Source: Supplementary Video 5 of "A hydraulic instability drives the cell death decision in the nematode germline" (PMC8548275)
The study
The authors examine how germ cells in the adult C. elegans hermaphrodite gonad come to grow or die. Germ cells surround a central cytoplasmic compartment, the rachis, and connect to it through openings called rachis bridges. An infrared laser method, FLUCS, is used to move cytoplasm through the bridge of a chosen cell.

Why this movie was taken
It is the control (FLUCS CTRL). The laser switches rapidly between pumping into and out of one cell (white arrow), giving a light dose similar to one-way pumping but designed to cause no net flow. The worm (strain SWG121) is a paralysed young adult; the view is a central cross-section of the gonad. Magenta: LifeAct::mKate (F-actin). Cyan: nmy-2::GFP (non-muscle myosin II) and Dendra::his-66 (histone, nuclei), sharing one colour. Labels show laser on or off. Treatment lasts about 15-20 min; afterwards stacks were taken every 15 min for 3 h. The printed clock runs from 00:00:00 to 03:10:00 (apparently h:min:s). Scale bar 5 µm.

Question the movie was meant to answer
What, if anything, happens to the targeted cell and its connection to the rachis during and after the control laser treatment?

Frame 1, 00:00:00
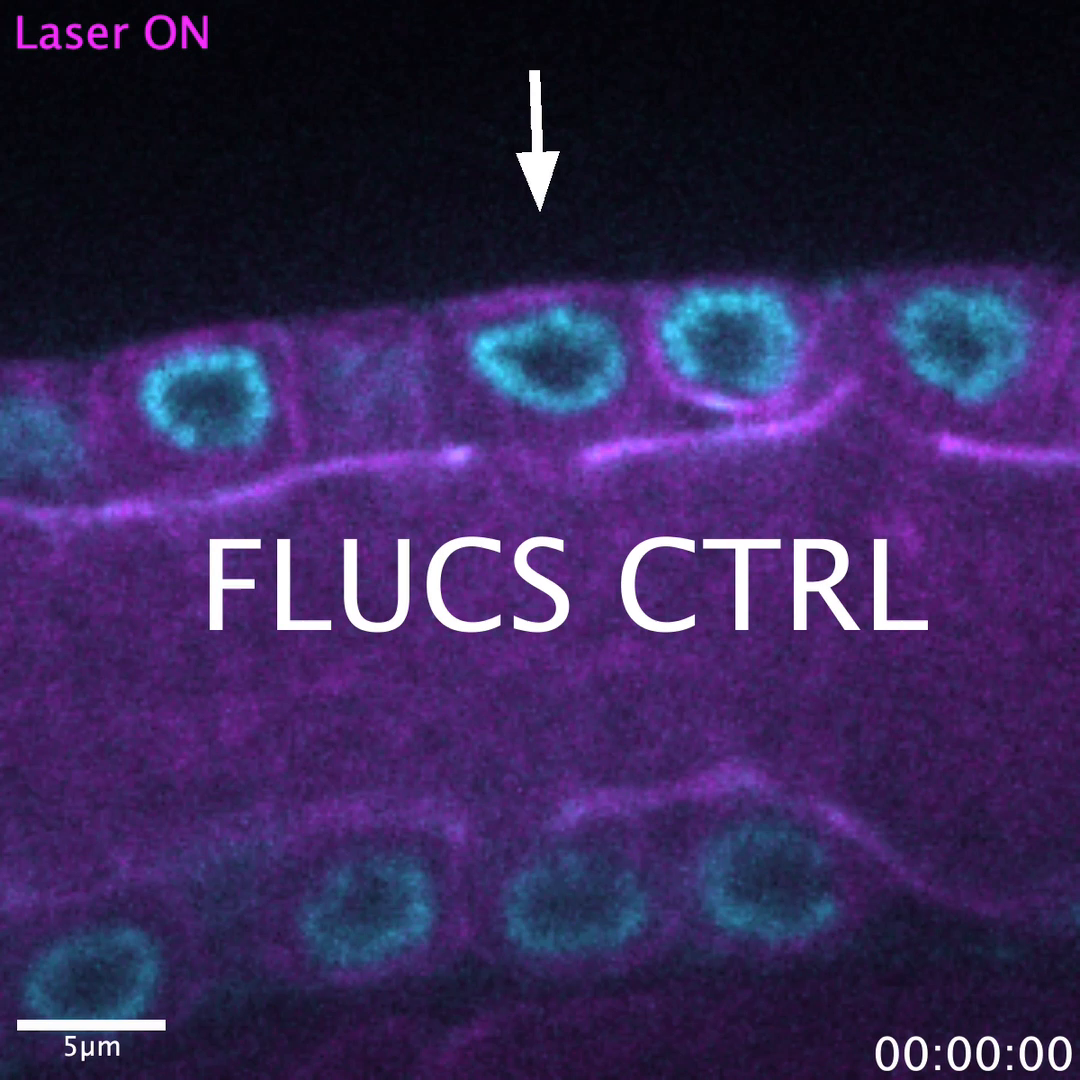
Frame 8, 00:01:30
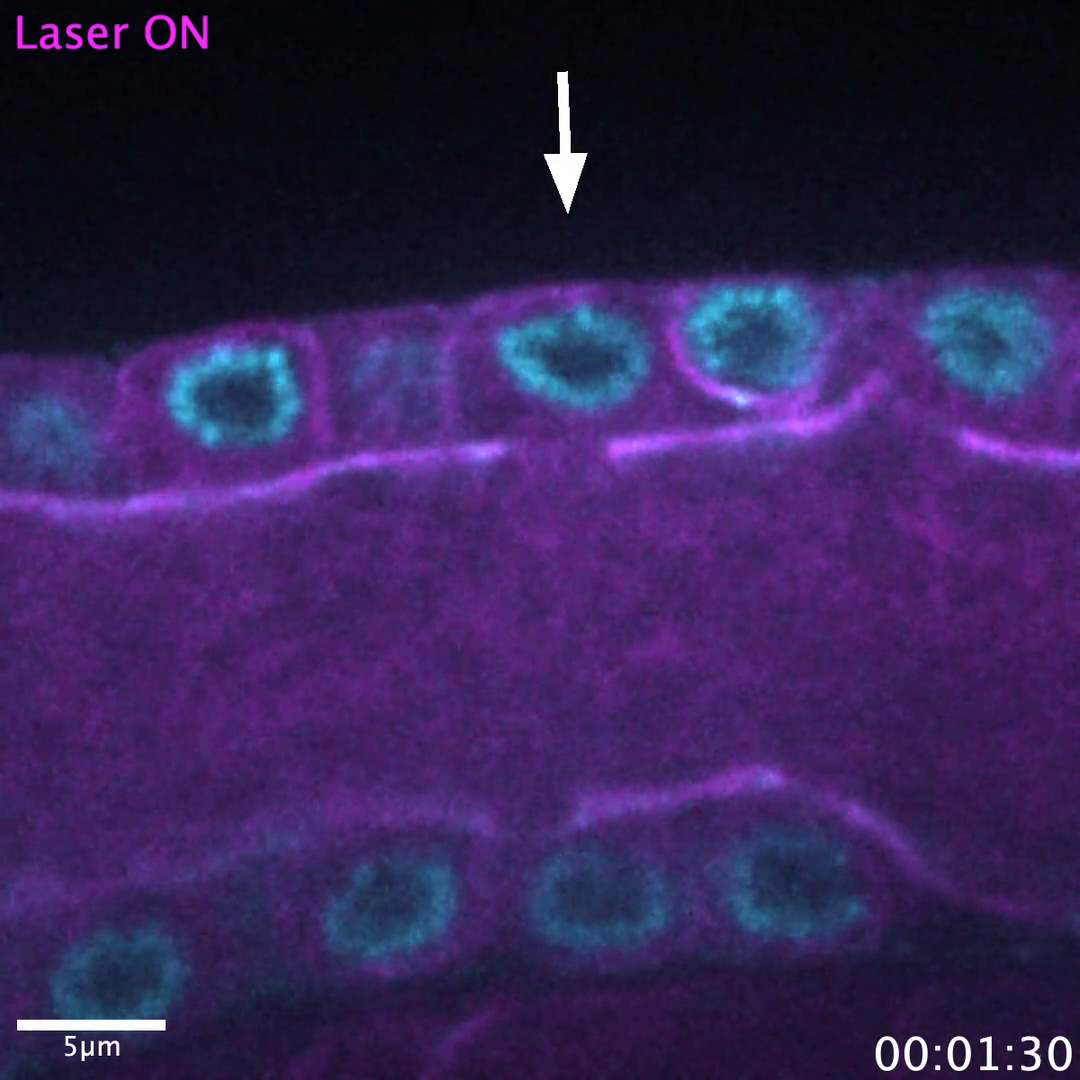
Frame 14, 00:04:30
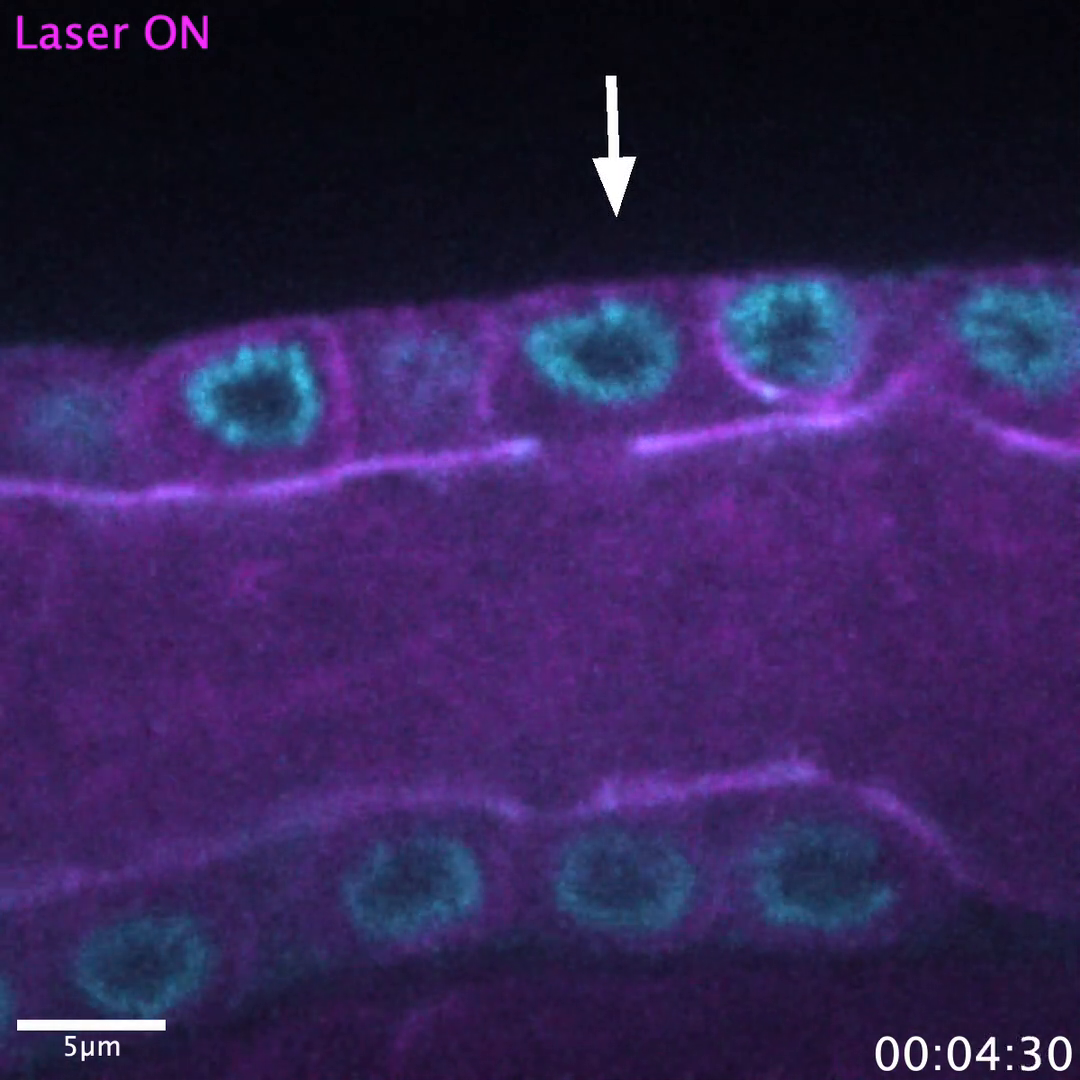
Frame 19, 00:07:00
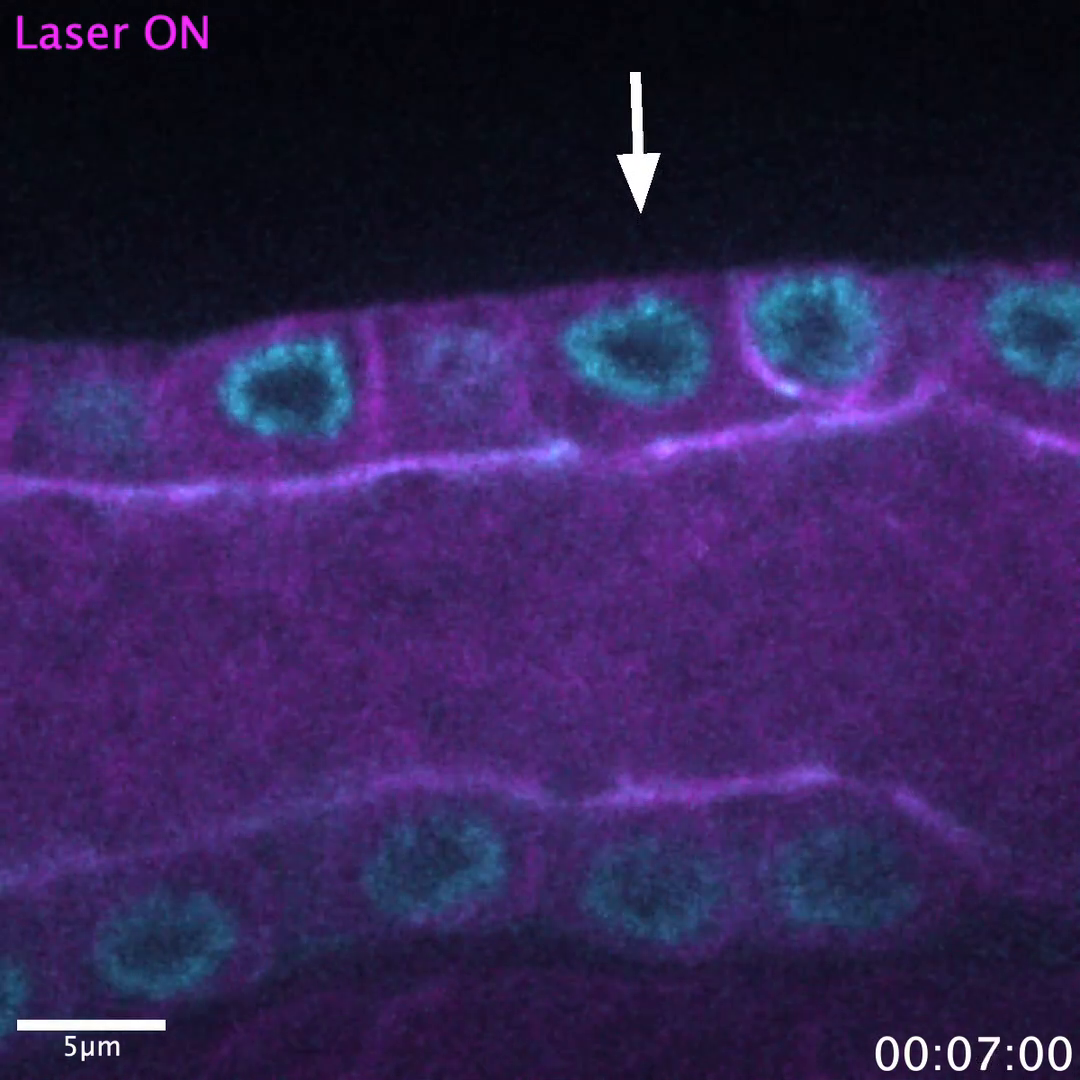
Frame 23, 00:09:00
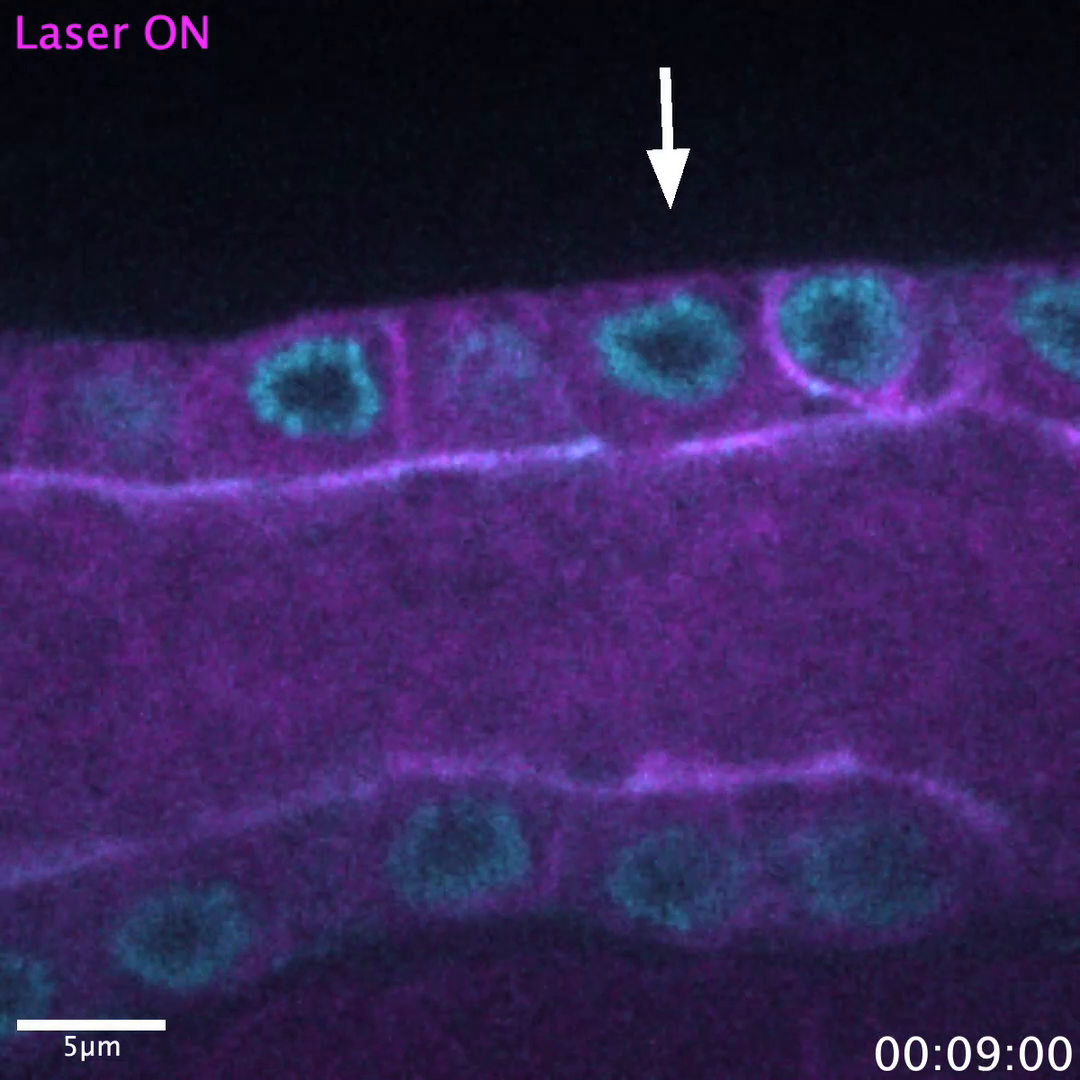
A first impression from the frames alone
A germ cell stays wrapped in an actomyosin cup for three hours without becoming a corpse. Seen: at 00:00 a LifeAct- and NMY-2-positive band already hugs this nucleus, separate from the rachis lining. It becomes a cup by about 9-12 min, nearly encircles the nucleus by 00:55, and is still present and richer in F-actin at 03:10. The nucleus never visibly compacts or shrinks for good. Established: germ cell cellularisation normally precedes death, and the rachis ring closes completely only shortly before a corpse appears. Inference: this may be a stalled or long-lived separated cell, a cell still fed through a bridge outside this plane, or a slow death without early condensation. Because the band predates treatment, the control laser did not initiate it. It means a separated-looking cell sat next to the control target throughout.

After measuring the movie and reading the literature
Actin-wrapped neighbour is probably a dying germ cell
One untreated germ cell beside the laser target stays wrapped in an actin-myosin cup for about three hours, most likely as an ordinary dying germ cell, because such cells are known to keep a full-sized nucleus at first, but its death, and its separation from the shared cytoplasm, were not tested.

Limits first. This is one cell, in one section of one movie. Whether it is closed off, dead or engulfed could not be tested, because that needs the original stacks, a cytoplasmic exchange test or a death marker. One control went against my first reading.

The cup is real. Actin and myosin hug this nucleus at 00:00 and at 19 of 19 sampled times to 03:10. Its actin edge is about twice as steep as around the target and the left neighbour in 13 of 14 measured times; the exception, 01:55, is blurred. The cup does not get richer: relative to the rachis it is 2.09 at the start and 1.98 at the end. Nor does the outline shrink for good, about 4.7 um at first and 4.5 um at the end, with noisy values between.

The nucleus is harder to read. Its histone ring weakens after 00:55 and is fainter than the target's in 9 of 9 late times. But the other untreated neighbour, which has no cup, weakens too (late means 14.4 cup, 18.8 left, 36.2 target). Defocus therefore remains a strong possibility. Green-rich, actin-poor material lies beside the cell late on, which might be somatic sheath since LifeAct is germline-driven, but the same threshold picks out many other places.

The best reading remains an ordinary dying germ cell, about 70%. The source paper defines dying by closure and rounding, and its dying example has the same cup around an uncompacted nucleus at 195 min; the same figure shows this very neighbour, unlabelled. In Video 6 one laser-emptied cell keeps a cup from 00:45 to 03:00 with its histone ring intact; that supports persistence but also shows that fading chromatin is not required. Independent imaging found that nuclei do not shrink when germ cells die (ratio 1.03, n = 22), peripheral actin rises 1.4-fold, and early engulfed cells are not compacted. So the missing compaction is no evidence of survival. The reader's third option, slow death without early condensation, is thus the likeliest and is already described. A stalled cell (13%) or a hidden bridge (12%) is not excluded. The cup's presence in the first frame argues against the laser as its cause.

What is left is duration. Published stages are shorter: refractile by 96 min of a recording, ring closure 30-45 min before a corpse, corpse about 29 min even in levamisole. Neither persistent cell here was seen to clear (0 of 2), and the onset of this one was not filmed. That is too little to claim a new behaviour. The useful point is modest: a cell probably beginning to die sat next to the control target throughout.

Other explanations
1. Stalled or long-lived separated living cell: about 13%. For: outline kept for 3 h, no compaction. Against: lack of compaction is normal in early germ-cell apoptosis; no wild-type precedent was found in searches.
2. Living cell still fed through a bridge outside the section: about 12%. For: only one plane shown, stacks spaced 1 um; not tested. Against: nucleus-sized round outline and gap from the lining.
3. Started by the laser: about 5%. Against: cup already in the first frame. Frame 1 carries the Laser ON label and no earlier frame exists, so pre-laser presence is inferred from the 00:00 clock.
Separate question, defocus as the main cause of the histone fade: about 45%. For: left neighbour fades and recovers (2.5 at 01:55, 37 at 02:10). Against: cup nucleus never recovers in 9 late times; target keeps its ring. It leaves the cup itself untouched.
Late ring formed by neighbouring germ cells around a sheath phagosome: a late form of the best explanation, not separable here.

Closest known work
Nearest: PMC6053125 (opened). Same: dying germ cells become small and round, gain peripheral F-actin, close, and are wrapped by sheath without nuclear shrinkage. Timing in one recording: normal DIC look until about 79 min, refractile by 96 min. Corpses persist for days only in engulfment-defective mutants. Left as new: only the length, about 3 h, in one cell.
PMC11376560 (opened). Same: shrinkage 1-2 h and full ring constriction 30-45 min before a corpse; cortical actomyosin enriched. Differs: shorter, microfluidic imaging.
PMC3656144 (opened): control germ corpse lasts 29.3 +/- 2.5 min by DIC in levamisole-mounted worms. So paralysis alone does not obviously prolong this stage.
PMC8769646 (opened): sheath engulfment, 2-4 corpses per arm; no timing for this stage.
PMC8548275 (source, opened).

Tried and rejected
Histone-ring loss as a sign of death specific to the cup cell: rejected, the cup-free left neighbour fades too. Green/red patch as proof of sheath: rejected, the same threshold marks many other places. Sharp LifeAct as proof of nuclear focus: rejected, left neighbour has a normal LifeAct edge while its histone ring is weak. F-actin enrichment over time: gone after normalising to rachis. Closure angle: unstable. Second ring right of the cup at 00:55-01:10: two time points only, no claim. Slow clearance due to paralysis: weakened by the 29 min corpse time in levamisole. Literature searches for a stalled separated cell found none.

